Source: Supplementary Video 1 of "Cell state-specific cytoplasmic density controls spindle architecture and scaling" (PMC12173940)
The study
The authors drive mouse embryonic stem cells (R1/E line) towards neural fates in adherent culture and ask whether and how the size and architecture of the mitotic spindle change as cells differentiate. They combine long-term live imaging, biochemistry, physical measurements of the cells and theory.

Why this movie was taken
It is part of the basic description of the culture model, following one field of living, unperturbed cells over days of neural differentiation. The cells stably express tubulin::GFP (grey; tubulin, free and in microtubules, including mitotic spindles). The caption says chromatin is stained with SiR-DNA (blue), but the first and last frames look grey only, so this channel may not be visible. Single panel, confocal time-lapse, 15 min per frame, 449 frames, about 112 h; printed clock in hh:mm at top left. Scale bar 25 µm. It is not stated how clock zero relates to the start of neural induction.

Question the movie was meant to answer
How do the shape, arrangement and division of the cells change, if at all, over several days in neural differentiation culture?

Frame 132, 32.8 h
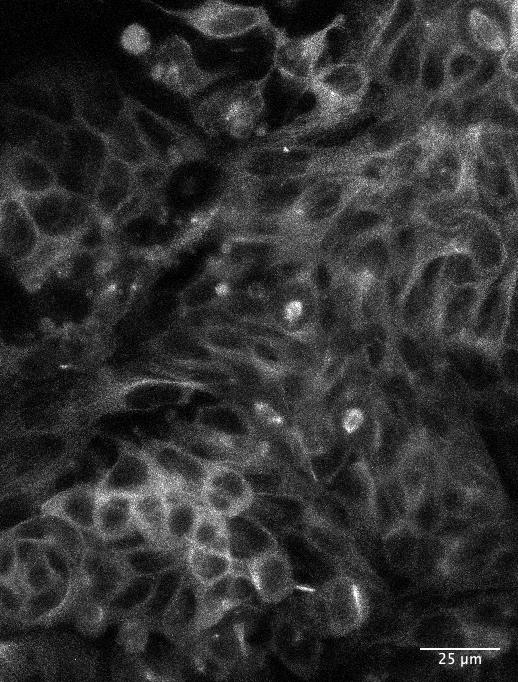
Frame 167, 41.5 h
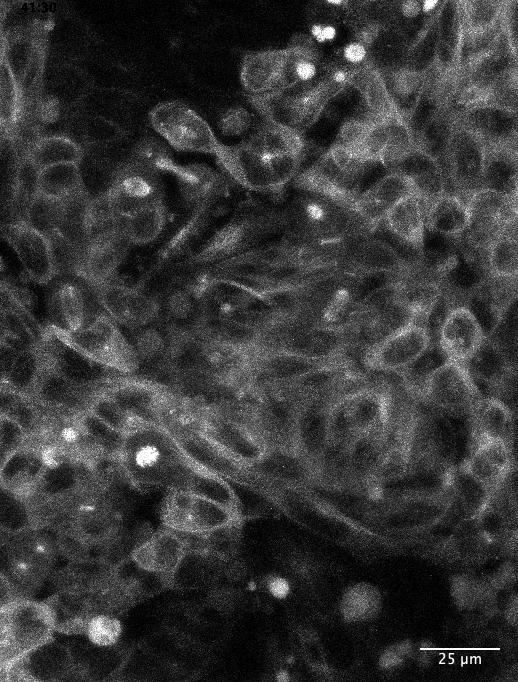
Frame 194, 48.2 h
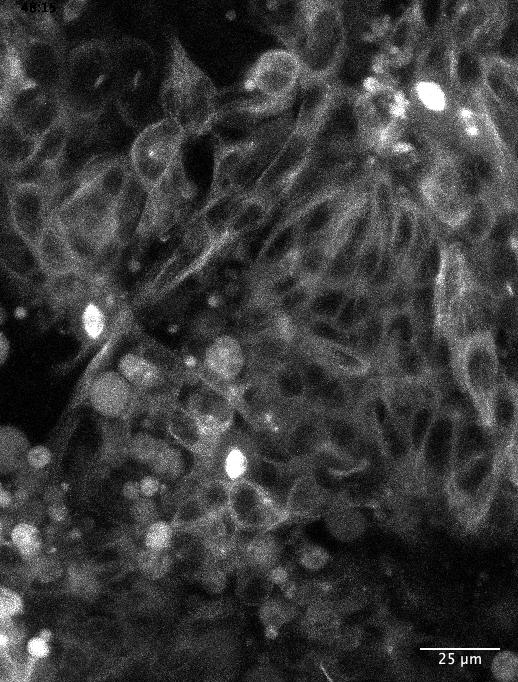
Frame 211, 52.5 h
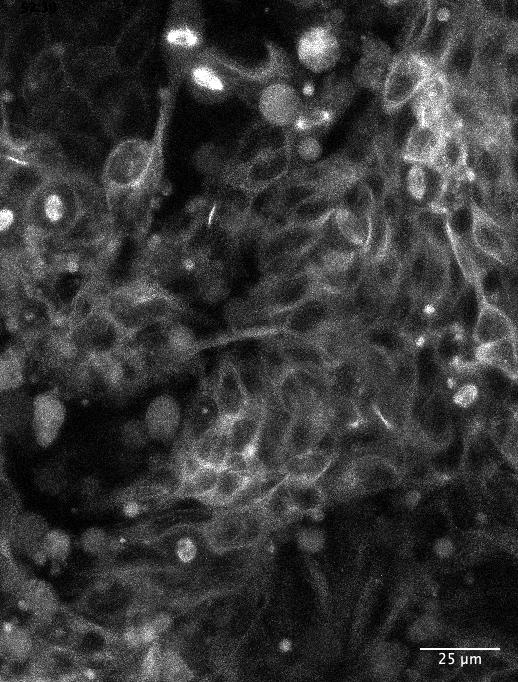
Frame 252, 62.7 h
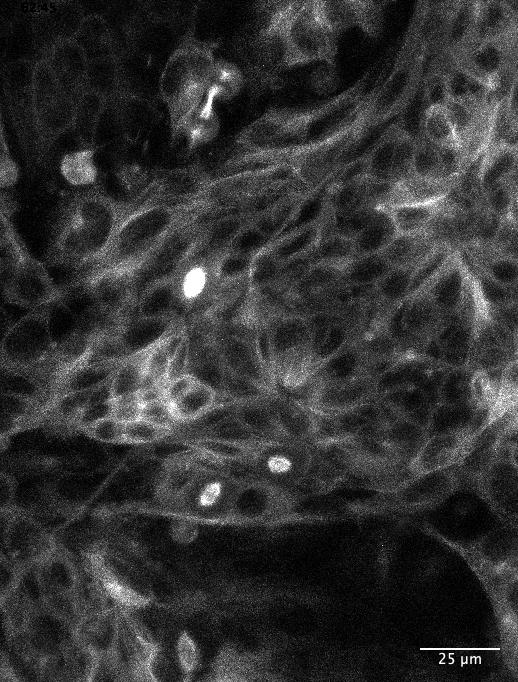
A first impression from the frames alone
The first fan of elongated cells points at a degenerating cell, so it may be an extrusion rosette rather than a neural one. At 44.8 h a bright, frothy cell with dark vacuole-like holes lies at or just above the point toward which the slender cells taper. At 48.0-48.2 h the cells still converge there, and bright ragged fragments sit at the apex. By 49.2-51.2 h the fan has given way to a cobblestone. The notes read the fan as early neuroepithelial order and its loss as relaxation or a focus effect. In other epithelia, neighbours of a dying cell are known to elongate toward it and form a transient rosette that resolves after extrusion. That would explain both the convergence and the transience here. It is inference, but it gives a non-neural route to a radial pattern and would separate this fan from the durable hubs after about 64 h.

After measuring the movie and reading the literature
Early cell fan probably not a dying-cell rosette
In one field of a neural differentiation culture, a fan of slender cells lasts about five and a half hours; the bright "frothy" patch said to be a dying cell at its tip lies 24-32 µm beyond the tip and contains intact nuclei, and the fan comes back later nearby, so early unstable tissue order fits better, although the cause of its loss is not known.

What cannot be settled here comes first: this movie has no polarity, fate or death marker and only one optical section, and only one early fan was studied. The first reader proposed that it was an extrusion rosette pointing at a dying, vacuolated cell at about 45 h. The fan is real. The dying cell at its tip is not.

Fan. Alignment rises at 43.0-43.5 h, holds until 48.75 h and falls at 49 h. None of 480 control searches matches it. Focus and frame correlation do not change at its loss.

Supposed dying cell. Close up it is a clump of tubulin-bright cells whose dark holes are nuclei, with one small bright body between them. It lies 24-32 µm from the apex at 44.75-45.5 h, and order around it is mostly absent. Two of 10 measured candidate positions come within 12 µm of the apex, at 46.25 and 48.25 h, well after the fan begins. Around 185 fragment clusters before 64 h there is no radial excess, while durable hubs score clearly on the same measure.

Against my reading: fragments are close during the score peak, and the fan is lost just after bright ragged material appears near it, as resolution after extrusion would predict. I therefore leave extrusion at about 12%; a death out of plane is untested.

Return. The fan scores 0.34 again at 52.5-54 h, matched by 5 of 1,472 control searches, in a window chosen after the fact. Complete hubs stand to the right and below later, but no cells were followed between them.

Divisions. By eye about 8-13 mitoses pass through the zone in the cobblestone period, against one before. An automatic count does not make this exceptional (16% of 513 controls equal or higher), and the first division follows the loss by 1 h. I do not claim that divisions cause the loss. A dark gap opening beside the apex, or a change of optical level, remain candidates.

Reading. Unstable early neuroepithelial-type order is the best account (about 60%), by inference. The paper shows that rosettes emerge in this culture, and one mature rosette keeps its radial order in 10 of 10 sampled frames. It does not, in the passages read, discuss this fan. Neighbour elongation at extrusion is known (PMC8860846), as are unsynchronised and unstable rosettes in human cultures. What remains is one unexplained fan-loss-fan sequence.

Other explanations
1. Extrusion rosette (first reader), about 12%. For: neighbours of extruding cells can elongate (PMC8860846); fragments come within about 11 µm at frames 186 and 194, the first during the score peak; and the loss at frame 197 follows the bright ragged episode of frames 192-195, as resolution after extrusion would predict. Against: the named cell is off-target and nucleated; full-ring order around it is mostly near zero or negative; the fan precedes the close fragments by about 3 h; it returns; no zero-lag correlation between bright material and fan score (r = -0.10, range -0.39 to 0.27 over 3 h lags either way; this signal mixes spindles and debris). Around 185 fragment clusters in frames 1-255 there is no radial excess (4-14 µm: -0.021 ± 0.007, random -0.001 ± 0.002; 4.9% against 4.6% above 0.15), while 4 hub measurements give 0.13-0.25. Death out of plane is untested.
2. Shift of optical level through unchanged tissue, about 20% as the main cause of appearance and loss. For: one section; a cobblestone is what another level could show. Against: sharpness unchanged. The published pipeline refocuses on the coverslip each cycle, but it is not stated that this movie used it.
3. Tension or flow toward the bright column on the right, about 8%. For: one-sided; a dark gap opens at the upper left of the apex in frames 195-199, as the fan is lost, so a local retraction could have released it. Not tested.

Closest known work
PMC8860846 (opened in passages) is nearest to the proposed mechanism: review of extrusion, in which Src relaxes junctions and lets neighbours elongate. Same: neighbour elongation. Differs: no dying cell at this focus, and the fan returns.
PMC4608579 (opened in passages) is nearest to my reading: live human neural rosettes, mitosis at lumens, advanced rosettes unstable. Differs: established human rosettes, late instability.
PMC7593581 (opened in passages): rosettes arise stochastically and without synchrony in human NPC monolayers. Differs: no fan-loss-fan sequence in the passages read.
PMC7851871: tried, not available. PMC12148018, PMC10247533: abstract openings only.
Left as new: only that one early fan was lost and reappeared nearby within about 3 h, cause unknown.

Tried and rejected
Division burst as cause of fan loss: rejected as unsupported, because the automatic count is within the control range and the first division comes 1 h after the loss. Earlier loose count (4.5 against 1.5 bright objects per frame) withdrawn as evidence, since it mixes debris with spindles. Unconstrained apex search: jumps between places, replaced by a constrained track. Fan excess at fragments after frame 257 (0.177 against 0.111): not taken as extrusion, since bright hub centres can be picked as fragments; this was not checked separately. First small-ring debris test crashed, rerun in a check. Searches for death-seeded neural rosettes found none in titles and openings shown.

